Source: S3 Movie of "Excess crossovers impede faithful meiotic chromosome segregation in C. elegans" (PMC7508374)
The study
The authors use worms carrying meT7, an end-to-end fusion of chromosomes III, X and IV, which earlier work showed can form more than one crossover. They ask how crossover number relates to chromosome organisation and segregation in oocyte meiosis. Oocytes of this strain have four chromosome pairs: meT7 and normal I, II and V.

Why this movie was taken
It belongs to a set of live recordings of meT7 oocytes that complements images of fixed oocytes. Worms were grown at 20°C, moved to 25°C overnight (16–20 h), then cut open for imaging. Microtubules (GFP::TBB-2) are magenta; chromosomes (mCherry::HIS-11, a histone) are green. Left panel: both channels merged; right panel: the green channel alone. Spinning disk confocal, maximum projection of a 16 µm stack with 1 µm spacing; the methods give one stack every 5 s. Playback is 25 frames per second. No clock or scale bar is visible in the frames supplied.

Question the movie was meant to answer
How do the chromosomes behave during the two meiotic divisions of a living meT7 oocyte?

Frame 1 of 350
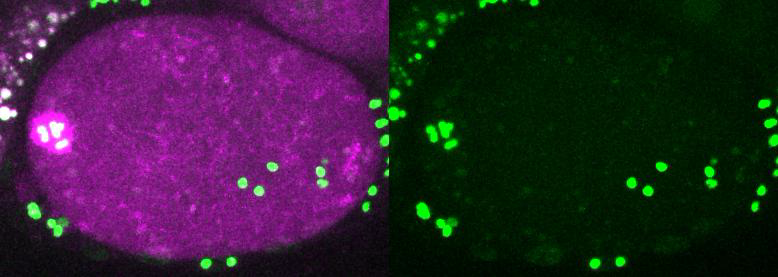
This is a *C. elegans* oocyte completing meiosis, the two divisions that discard three quarters of its replicated genome into polar bodies. Its spindle has no centrosomes: microtubules assemble around the chromosomes, and motors and crosslinkers shape them into two poles. Crossovers and sister cohesion hold homologs together as bivalents. In normal worms, a single off-centre crossover defines which cohesion is cut at anaphase I and which holds sisters together until anaphase II. The fused meT7 can carry extra crossovers, so the test is whether it still orients, releases and segregates in time with I, II and V.

The oocyte is now in meiosis I before anaphase, probably late prometaphase or metaphase. GFP::TBB-2 forms a dense, rounded spindle against the cortex at one end, placed where a polar body could be extruded. Inside, HIS-11 marks compact chromosomes in three masses with no sign of separation. One mass has two lobes, which could be two small bivalents touching; with the rod and the broad, forked mass that would make the expected four pairs. The broad mass covers about 45% of the chromosomal HIS-11 area. meT7 joins three of the six chromosomes and should be the largest bivalent, so this mass is the best candidate, although two overlapping bivalents could look alike.

The small, round HIS-11 bodies elsewhere are probably sperm nuclei, mostly outside the oocyte; those over the cytoplasm may lie above or below it. The fertilising sperm cannot be identified, and the faint tubulin patch at the opposite end is unexplained.

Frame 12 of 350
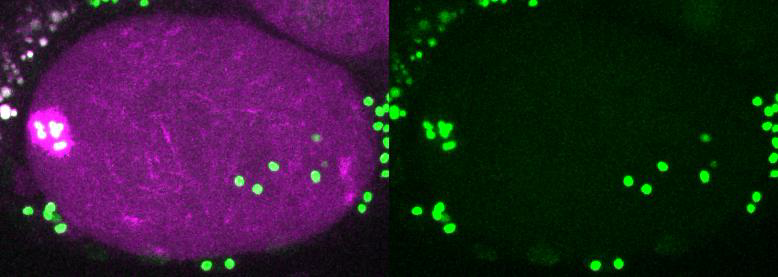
The meiosis I spindle is still holding its bivalents before anaphase, about 55 seconds on if each frame is one stack. The HIS-11 masses keep their arrangement, so the chromosomes have not released. Midway, the two-lobed mass resolves into two small round bodies with a gap between them, which touch again by the end. They are more likely two small bivalents shifting in projection than homologs letting go, because nothing else parts. Counted this way, four bodies match the four expected pairs, and the broad one, still about 45% of the HIS-11 area, is probably meT7. The tubulin around them looks slightly more extended, but no clear bipolar axis has formed.

In the cytoplasm, GFP::TBB-2 picks out some longer fibres, though the array as a whole is no denser. The opposite patch persists but breaks into small foci.

Several sperm nuclei near the spindle end and over the cytoplasm rearrange independently, supporting motile sperm outside the oocyte. The three clustered ones barely move. A fainter HIS-11 body separates from the bright nuclei at the opposite end and drifts off alone; it could be the fertilising sperm's chromatin.

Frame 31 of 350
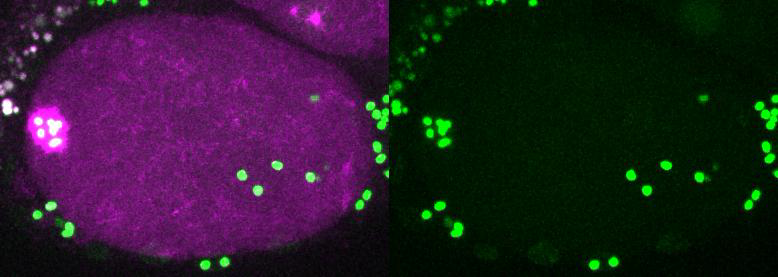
The oocyte is still holding its homologs together, about 95 seconds later by the stated stack rate. The HIS-11 masses keep their order and make only small turns. The two small bodies round up again with a narrow gap between them, the second time they have parted and the rest of the chromosomes have not. That supports two separate bivalents, which with the rod and the broad probable meT7 make four. It is not anaphase, because no other mass divides. The GFP::TBB-2 spindle stays compact at the cortex, without clear poles.

Elsewhere the cytoplasmic microtubules look only slightly sparser, a change close to their variation from one stack to the next. The patch at the opposite end thins to a faint curved band. The faint HIS-11 body glides along that end of the oocyte while the bright sperm nuclei beside it hold their places, so it is probably inside and carried by the cytoplasm.

In the neighbouring cell, tubulin gathers into a bright star-shaped focus beside a weaker one. No compact HIS-11 marks them, so these are perhaps centrosomes maturing in a post-meiotic embryo, or structures drifting into the imaged volume.

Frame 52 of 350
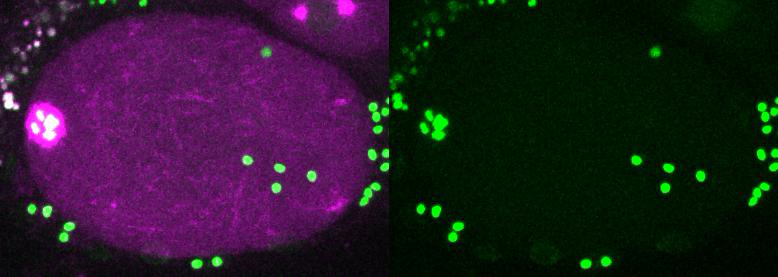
The oocyte is still before anaphase I, but its chromosomes are drawing together as the spindle becomes rounder and sits closer to the cortex. Each of the two small HIS-11 bodies lengthens and tilts, while the lowest mass merges with the broad one in projection. The small bodies behave as independent bivalents, so with the lowest mass they are probably I, II and V, leaving the broad one as meT7. The packing could be late congression or the spindle shortening and rotation that precede anaphase I in normal oocytes; turning could contribute.

Long cytoplasmic microtubules show here and there, with little overall change, while tubulin at the opposite end gathers toward one brighter patch.

The faint HIS-11 body keeps gliding along the oocyte's flank, away from the crawling sperm outside. It is probably the fertilising sperm's chromatin, which microtubule-dependent cytoplasmic streaming can carry long distances in worm zygotes [PMC11288632].

In the neighbouring cell, the two tubulin foci enlarge and move apart around faint, diffuse HIS-11, supporting maturing centrosomes beside an embryonic nucleus.

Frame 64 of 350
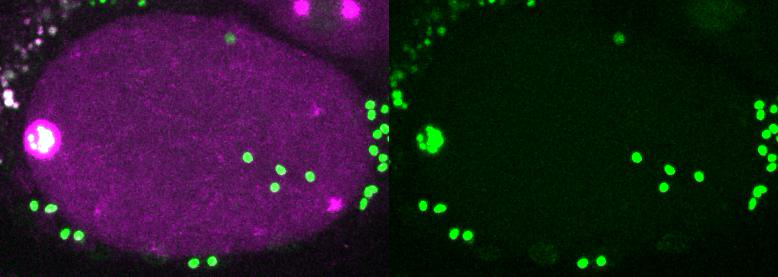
The oocyte is still in meiosis I, but its spindle is contracting around the chromosomes, probably in the last steps before anaphase I. Over about a minute, GFP::TBB-2 tightens steadily into a smooth, bright ball against the cortex. The upper separate bivalent merges with the broad HIS-11 mass in projection. The other becomes a dumbbell of two adjoining bodies, perhaps homologs seen edge-on while still linked. No two sets move apart, so anaphase has not begun. In normal oocytes, APC/C activation triggers spindle shortening and then dynein-driven rotation. That fits here, though turning toward the viewer could also round the spindle and crowd the chromosomes, and meT7 is no longer separable.

The long cytoplasmic microtubules fade again while tubulin gathers into a bright focus at the opposite end and several weaker ones. This is probably a shift in microtubule organisation as the cell-cycle state changes. Several foci, without clear HIS-11, argue against a single sperm aster.

In the neighbouring embryo, the centrosomes edge slightly farther apart around the diffuse nucleus.

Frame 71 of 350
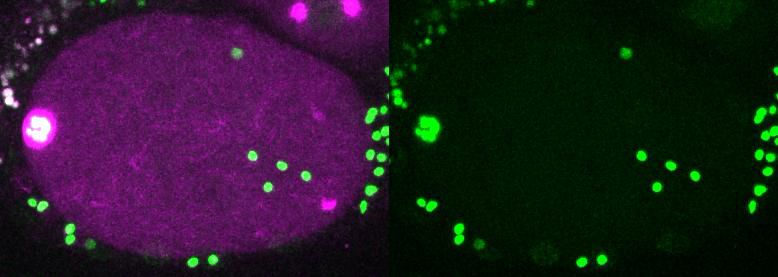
The oocyte still holds its bivalents together, and they are now packing into one group. Over about 35 seconds the dumbbell-shaped bivalent beside the main HIS-11 mass closes up against it, leaving a rounded cluster with lobes around small internal gaps. No two sets move apart, so anaphase I has not visibly begun. Gaps within a round cluster would suit bivalents in a rosette seen down the pole-to-pole axis. If so, the spindle is not yet perpendicular to this nearby cortex, which weakens my earlier hint of rotation. Crowding inside a shortened spindle could look similar, and meT7 cannot be picked out.

The GFP::TBB-2 spindle stays a tight ball but, mainly in the last 10 seconds or so, slides a short way along the cortex and presses closer to it. Cytoplasmic fibres show slightly more in the last couple of stacks, too briefly to tie them to the slide. Cytoplasmic flow could still carry the spindle, and slight turning of the cell could contribute. The focus at the opposite end persists in a flatter form.

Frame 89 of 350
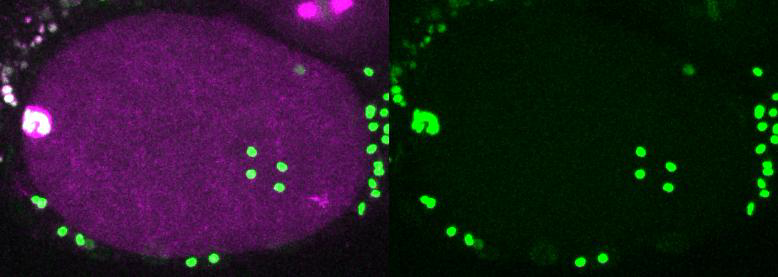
The oocyte is probably at the metaphase–anaphase I transition: its chromosomes are reorganising while the spindle draws tighter around them. Within about 15 seconds a narrow gap briefly divides the HIS-11 cluster into two blocks lying side by side along the cortex, then closes. Over the next minute, the cluster becomes a horseshoe, with one arm near the cortex, one deeper, and a join at one end. This could be homologs starting to part outward and inward while some stay linked, perhaps meT7, or an incomplete ring of bivalents turning in projection. Two free sets are not visible, so segregation is unproven; the changing gap weakens my simple end-on rosette reading.

The GFP::TBB-2 rim thins around the chromosomes, suggesting loss or redistribution of spindle microtubules. Cytoplasmic fibres fade again, and the opposite focus frays into a faint star.

In the neighbouring embryo, the centrosomes enlarge and draw together as diffuse HIS-11 condenses into a narrow bar between them, supporting a mitotic spindle with a metaphase plate.

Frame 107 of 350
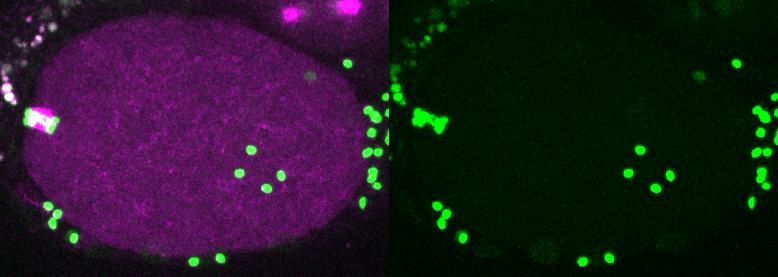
Anaphase I is now visible. Over about 90 seconds the horseshoe of HIS-11 opens into an outer set at the cortex and an inner set facing the cytoplasm, so my earlier horseshoe was probably homologs already starting to part. The gap opens mostly in the first minute, then widens slowly. A HIS-11 bridge along one side stretches and thins but does not break. Lagging meT7, held by extra crossovers and the cohesion around them, is a good candidate, though overlap or normal late release could look similar.

GFP::TBB-2 now fills the space between the sets, with chromosomes at both ends. In normal worm oocytes such central microtubules help drive segregation, and they probably do so here. The spindle now points roughly into the cell, placing one set for the polar body.

The tubulin focus at the opposite end disappears, while fibres through the cytoplasm become clearly denser from about 25 seconds in and stay so. Microtubule organisation therefore shifts across the whole oocyte as anaphase begins, perhaps through the same cell-cycle switch.

In the neighbouring embryo, the spindle poles move well apart and faint HIS-11 becomes two patches, consistent with mitotic anaphase.

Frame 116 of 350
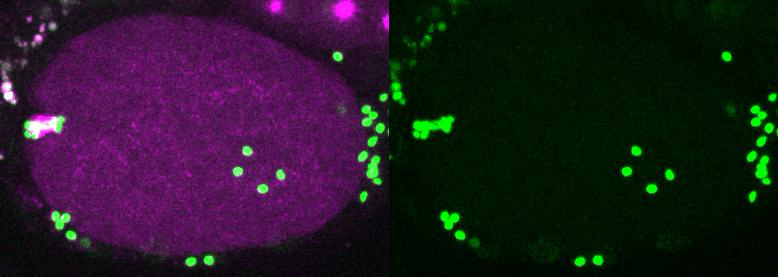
The oocyte is continuing anaphase I and probably starting to shape the first polar body. Over about 45 seconds by the stated stack rate, the inner HIS-11 set moves deeper while the outer set stays at the cortex, so the chromosome figure lengthens by about a fifth, mostly in the last 30 seconds. This is the first clear elongation, as expected once central microtubules push the sets apart. The inner set also swings from one side to the other, mostly in the first 30 seconds, as if the spindle pivots about its cortical end; cytoplasmic flow could push it. Late in the interval the oocyte's edge draws inward around the spindle. In other worm oocytes, an actomyosin ring ingresses here and encloses the outer set, but no closed ring is visible.

GFP::TBB-2 between the sets narrows, consistent with central microtubules bundling as they lengthen. The HIS-11 bridge turns with the spindle and remains unbroken. Its persistence strengthens the case for a real link or lagging chromatin over chance overlap, with meT7 still only a candidate.

In the neighbouring embryo, the poles separate a little further, fitting continued anaphase.

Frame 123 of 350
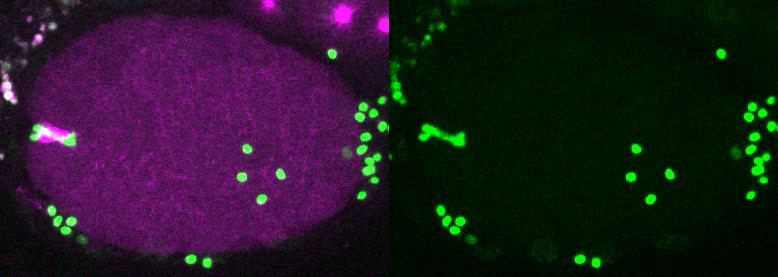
The oocyte is still in anaphase I, with its two chromosome sets moving slightly farther apart but not free of each other. Over about 35 seconds the HIS-11 bridge is drawn from a broad link into a narrower, dimmer strand, mostly in the last 20 seconds. It remains continuous as the spindle turns, supporting real connected or lagging chromatin, perhaps meT7, although turning also changes the overlap. GFP::TBB-2 becomes more confined between the sets, as expected of central microtubules pushing them apart.

The inner set swings back across the spindle's axis, fastest midway, and the whole spindle then shifts slightly inward. At the opposite end, the faint HIS-11 body that has drifted inside the oocyte since early in meiosis I glides along the cortex over much the same period. Cytoplasmic flow probably moves both, and the body's long, smooth path favours the fertilising sperm's chromatin over a crawling sperm out of focus. The outer set moves inward too, and no furrow visibly closes between the sets, so polar body formation remains unconfirmed.

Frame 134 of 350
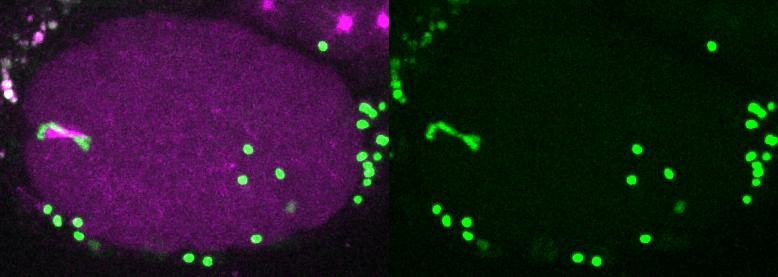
The oocyte is still in anaphase I, and its central microtubules appear to keep pushing the two chromosome sets apart without freeing them. Over about 55 seconds the HIS-11 figure lengthens by roughly a sixth, and the bridge thins further, most of all beside the inner set. It remains continuous through every change of angle, so a physical link or lagging chromatin now seems likelier than overlap. Unresolved meT7 crossovers or cohesion could provide it, but the chromosome is not identified. The outer set becomes a hook draped over the spindle's end, and the inner set fans out, perhaps as chromosomes lag unequally or turn. GFP::TBB-2 narrows between them, consistent with tighter bundling.

The whole spindle drifts a little farther inward and no furrow is visible, so extrusion remains uncertain.

The faint HIS-11 body leaves the opposite cortex and travels smoothly inward, which strengthens the case for fertilising sperm chromatin carried by cytoplasmic flow. A bright sperm nucleus instead jumps abruptly toward the oocyte's edge while its neighbours stay put, fitting sperm crawling outside.

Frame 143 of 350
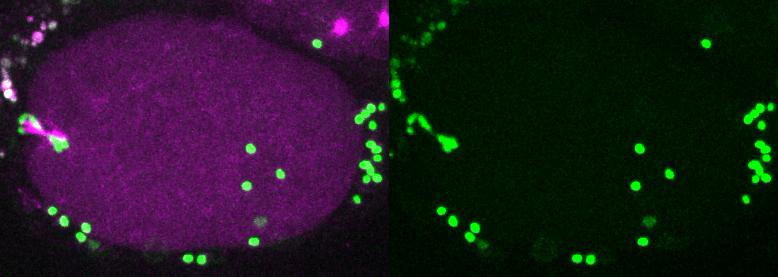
The oocyte is probably beginning to push its outer chromosome set into the first polar body. Over about 45 seconds, the whole spindle reverses its inward drift and moves out, fastest midway, until the outer HIS-11 set lies at or just beyond the edge of the tubulin-filled cytoplasm. Its length hardly changes, so this is transport rather than further separation, probably by cortical contraction or cytoplasmic flow. The inner set then swings sideways and gathers from a fan into a denser cluster, while the outer set breaks up into a small round body, a curved one and a thick rod that continues into the bridge.

GFP::TBB-2 narrows to a waist between two broader ends. A contractile ring squeezing the central microtubules would do this, as in other worm oocytes, but bundling or turning could also contribute, and no furrow closes. The HIS-11 bridge thins near this waist without clearly breaking. With its outer end now a single rod, the bridge looks like one large chromosome rather than several lagging together. If it is unresolved meT7, it risks being trapped at the division site.

The faint HIS-11 body keeps gliding smoothly while most bright sperm nuclei beside it stay put, which still favours fertilising sperm chromatin inside the oocyte.

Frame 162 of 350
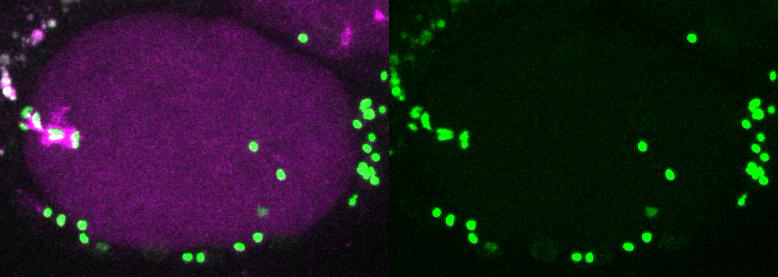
The oocyte loses its visible chromatin bridge and begins to build its second spindle around the chromosomes it keeps. In roughly the first 35 of 95 seconds, HIS-11 between the sets dims to little more than dense tubulin alone gives, so the link has released, broken or become too thin to detect. Lagging chromosomes appeared in only about 2% of wild-type anaphase I spindles [PMC4412107], so a bridge this lasting is unusual. Its outer end remains as a tapered rod pointing toward a block in the inner set. Rod and block each take up about half of their set's HIS-11 area. That fits the two separated copies of meT7, which joins three of the six chromosomes, although overlapping chromosomes could mimic it.

The inner set first swings nearer the cortex, then moves deeper. GFP::TBB-2 spreads from the narrow spindle into a broad, irregular fan around and beside it, as meiosis II spindles assemble around the retained chromosomes in other oocytes. In the last 30 seconds or so a smaller bar parts from the block, more likely chromosomes individualising than anaphase II, which would come very early. Fine cytoplasmic fibres become sparse.

The outer set stays at the edge, but polar body closure is not visible. In the neighbouring embryo, the clearly visible centrosome dims and elongates, consistent with disassembly late in mitosis.

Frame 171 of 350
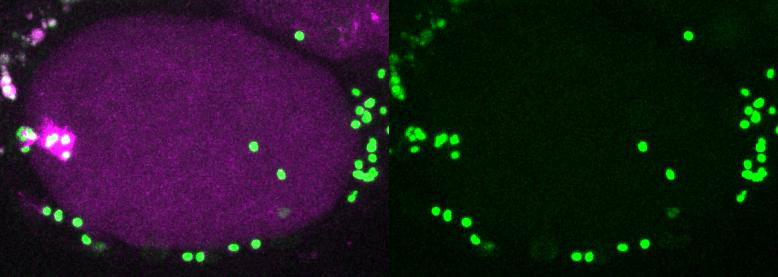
The oocyte is assembling its meiosis II spindle, gathering microtubules around the chromosomes it has kept. Over about 45 seconds, GFP::TBB-2 draws in from an irregular fan to a brighter, more compact mass, and the spray to one side shrinks. The deeper HIS-11 bar splits into two round bodies, mostly in the first 15 seconds, while the larger block moves closer to them. This convergence supports individualising chromosomes over anaphase II. Three bodies are resolved where four are expected. The block still takes up about half of the retained HIS-11 area, so it is probably meT7, and the larger of the two round bodies may be two chromosomes together.

A thin tubulin neck still joins this spindle to the outer set, which lies at or beyond the cytoplasm's edge and rounds up as it shifts along the cortex late on. That fits midzone remnants in a nearly closed polar body, but abscission is not visible. No HIS-11 strand crosses the neck, so any remaining link is undetectable.

The faint HIS-11 body glides back toward the opposite end, as cytoplasmic flow would carry it. In the neighbouring embryo, centrosomal tubulin disperses into faint patches, fitting mitotic exit.

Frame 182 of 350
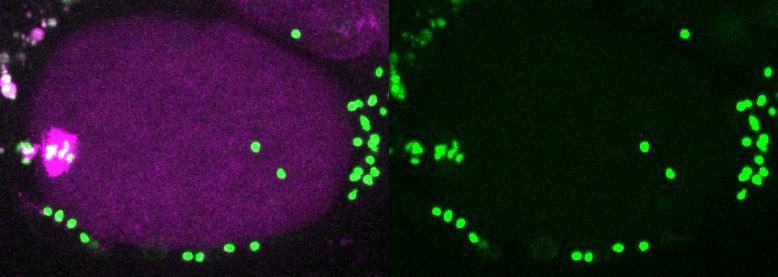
The oocyte is growing its meiosis II spindle and beginning to give it shape. Over about 55 seconds, GFP::TBB-2 around the retained chromosomes brightens and expands, mostly in the first 30 seconds, from a fuzzy mass into a sharp-edged body with several points. It then becomes a broader block, longest roughly along the cortex. Microtubules are probably being gathered into several immature poles that later merge, as in other acentrosomal worm spindles.

Inside, the larger round HIS-11 body lengthens into a rod and, in the last 20 seconds or so, divides into two. The oocyte's retained set then reads as one block, about half of its HIS-11 area, and three smaller bodies. That matches one meT7 with I, II and V, although some lobes could be sister chromatids. One small body remains at the deeper flank, perhaps a chromosome not yet drawn in; by size it is not meT7.

The outer set swings along the cortex and back while a thin tubulin neck still tethers it, so abscission remains unconfirmed. The faint HIS-11 body largely disappears, probably carried out of the imaged volume.

In the neighbouring embryo, fine curved microtubules replace the tubulin patches, fitting return to interphase.

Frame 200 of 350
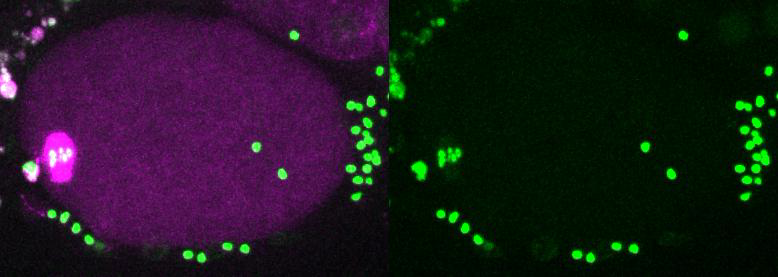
The oocyte has built a bipolar meiosis II spindle and lined up its retained chromosomes for the second division. Over about 90 seconds, GFP::TBB-2 changes from a many-cornered block into a smooth ellipse, mostly in the first 45 seconds, supporting immature poles being merged into two. Its long axis lies roughly along the cortex, as in normal worm oocytes before the spindle rotates for anaphase.

The deeper HIS-11 body joins the others as the chromosomes form a band across the spindle's middle, so no obvious straggler remains. By the end the band resolves into a longer body near the cortex and several small ones. The longer body stands where the large block was and holds a little under half of the HIS-11 area, so meT7 has probably aligned with the rest; the small ones may include separate sister chromatids. The gap between them runs along the spindle axis, separating neighbours within the plate, so this is metaphase rather than anaphase II.

The outer set slides along the cortex and compacts into a rounded mass, fitting a first polar body, but a faint tubulin thread persists and abscission is still unconfirmed.

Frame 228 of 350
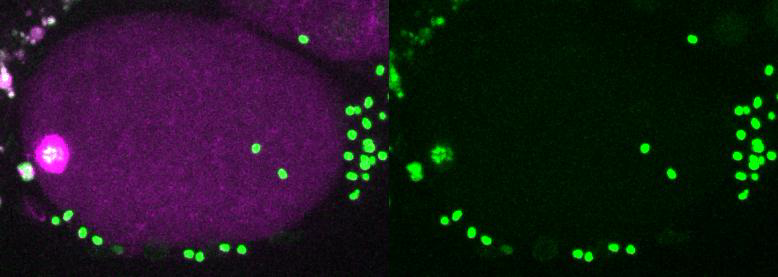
The oocyte is shortening its meiosis II spindle, probably preparing for anaphase II. Over about 140 seconds by the stated stack rate, GFP::TBB-2 first holds a long ellipse, then contracts steadily along its length in the second half into a nearly round ball slightly closer to the cortex. In normal worm oocytes, APC/C activation triggers such shortening before dynein rotates the spindle, and both may be under way here. Fine cytoplasmic fibres, sparse while this spindle was assembling, return late in the shortening, so microtubules may again be responding across the whole oocyte.

The HIS-11 band becomes a compact rosette of small bodies around a central one, suggesting that the plate is now seen partly down the pole-to-pole axis. Tilting toward the viewer may therefore explain some of the apparent shortening. The lobes outnumber the four expected chromosomes, so some are probably sister chromatids or parts of meT7, but no two sets separate.

The tubulin thread to the rounded outer set fades midway and is not visible by the end. This supports a sealed first polar body, although loss of microtubules alone does not prove membrane abscission.

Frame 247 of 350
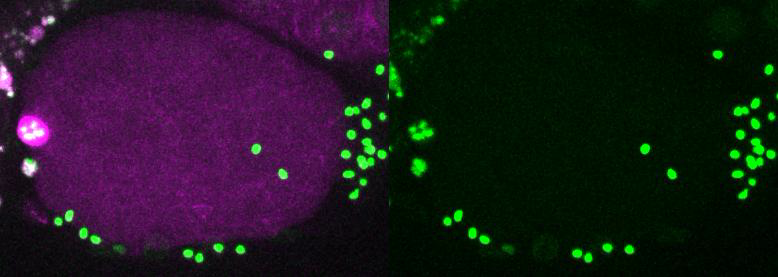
The oocyte is carrying its shortened meiosis II spindle hard against the cortex, probably in the last steps before anaphase II. Over about 95 seconds by the stated stack rate, GFP::TBB-2 shrinks slightly into a smooth ball. The spindle moves little at first, then travels outward and along the cortex in the second half until it sits at the cell edge. Dynein or cytoplasmic flow could move it. Fine cytoplasmic fibres stay about as visible as at the start, so the slide does not coincide with a further change in them.

Inside, the HIS-11 rosette opens into fewer, larger lobes with clearer gaps. By the end, a broad lower group and smaller upper bodies can be told apart. This could be sister chromatids beginning to part, or the plate turning as the spindle rotates. Two free sets are not visible, and meT7 is not identifiable.

The first polar body stays almost in place while the spindle moves away, with no thread between them, strengthening the case that it is sealed off.

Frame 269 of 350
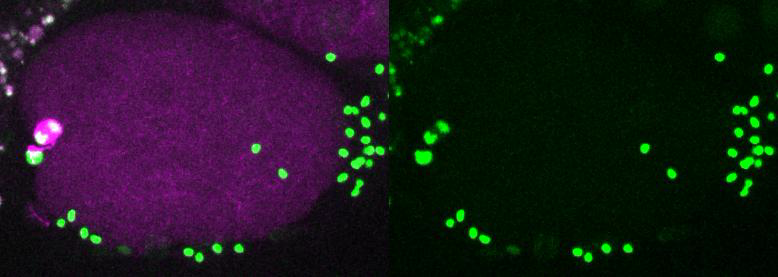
The oocyte has entered anaphase II, in which sister chromatids part. Over about 110 seconds by the stated stack rate, the HIS-11 lobes gather into two opposed sets in the first half, then separate further. One faces the cortex near the first polar body and the other the cytoplasm, as needed to discard one set. The previous rosette's opening was therefore probably the plate turning as sisters began to part. The GFP::TBB-2 ball keeps shrinking and, late on, narrows into a short oval along this axis, with no measurable gain in length. The first separation therefore happens inside a shortening spindle, before pushing by lengthening central microtubules can be seen. No bridge like that of anaphase I is resolved, but the gap is still small and meT7 is unidentified.

The first polar body rounds up and draws closer to the spindle, while a tubulin tail emerges from it and extends to the spindle's edge. This weakens my sealing claim: the tail may be an anaphase I midzone remnant in a persistent cytoplasmic link, or new microtubules merely overlapping it.

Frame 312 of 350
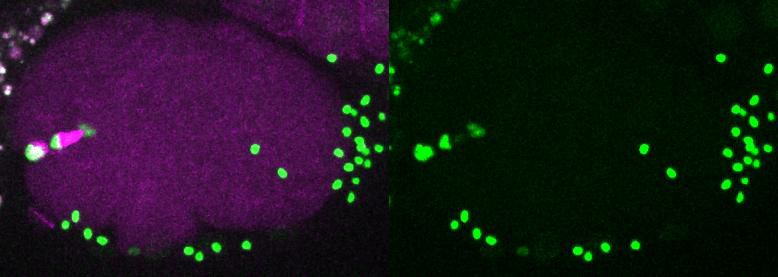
The oocyte is driving its sister chromatids apart in anaphase II, with the outward set placed for the second polar body. Over about 215 seconds by the stated stack rate, the distance between the two HIS-11 sets roughly doubles, rising fastest in the first 35 seconds and continuing to the end. GFP::TBB-2 stays dense between them as the spindle thins to about half its width and tapers toward the inner set, consistent with central microtubules pushing as they slide and bundle. The spindle also swings to point into the cytoplasm. Only a faint HIS-11 haze, little above what dense tubulin alone gives, lies between the sets. A strong link like that of anaphase I does not visibly recur, although thin strands cannot be excluded and meT7 remains unidentified. The inner set dims and spreads across the spindle end, perhaps by turning, moving deeper or starting to loosen.

The first polar body's tubulin tail disappears within about 80 seconds, favouring a transient remnant but not proving closure.

Late on, the oocyte's side folds inward at two places around a bulge. This is probably cortical contraction; control worm oocytes also form a few furrows away from the spindle in meiosis I [PMC7571700]. It is distant from any polar body furrow.

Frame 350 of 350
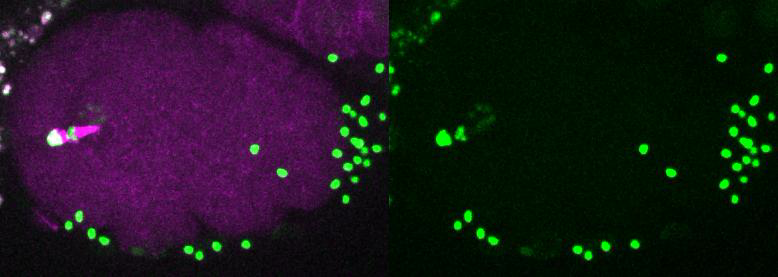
The oocyte is probably ending anaphase II and starting to decondense the chromatin it keeps, an early step toward a female pronucleus. Over about 190 seconds by the stated stack rate, the inner HIS-11 set dims and spreads into loose, faint lobes beside the spindle tip. Sperm nuclei stay bright, arguing against bleaching; moving out of the imaged volume could contribute. The sets gain only about a tenth in distance in the first minute and then no more, while GFP::TBB-2 between them narrows, fitting a maturing midzone.

One inner lobe is drawn out into a very faint streak beside the spindle tip, pointing toward the outer set. It fades before reaching it, and the rest of the gap is no brighter than tubulin alone would give, so this is more likely loosening chromatin than a bridge.

The first polar body and spindle move inward steadily while the oocyte's edge stays put, and the outer set closes on that polar body. Tubulin beyond the polar body is present but weaker than deep in the oocyte. Incomplete extrusion or reabsorption is possible, although a thin layer of cytoplasm above or below would also look like this. No second polar body visibly closes before the movie ends.

Shallow folds multiply along the oocyte's side, probably as cortical contraction continues.

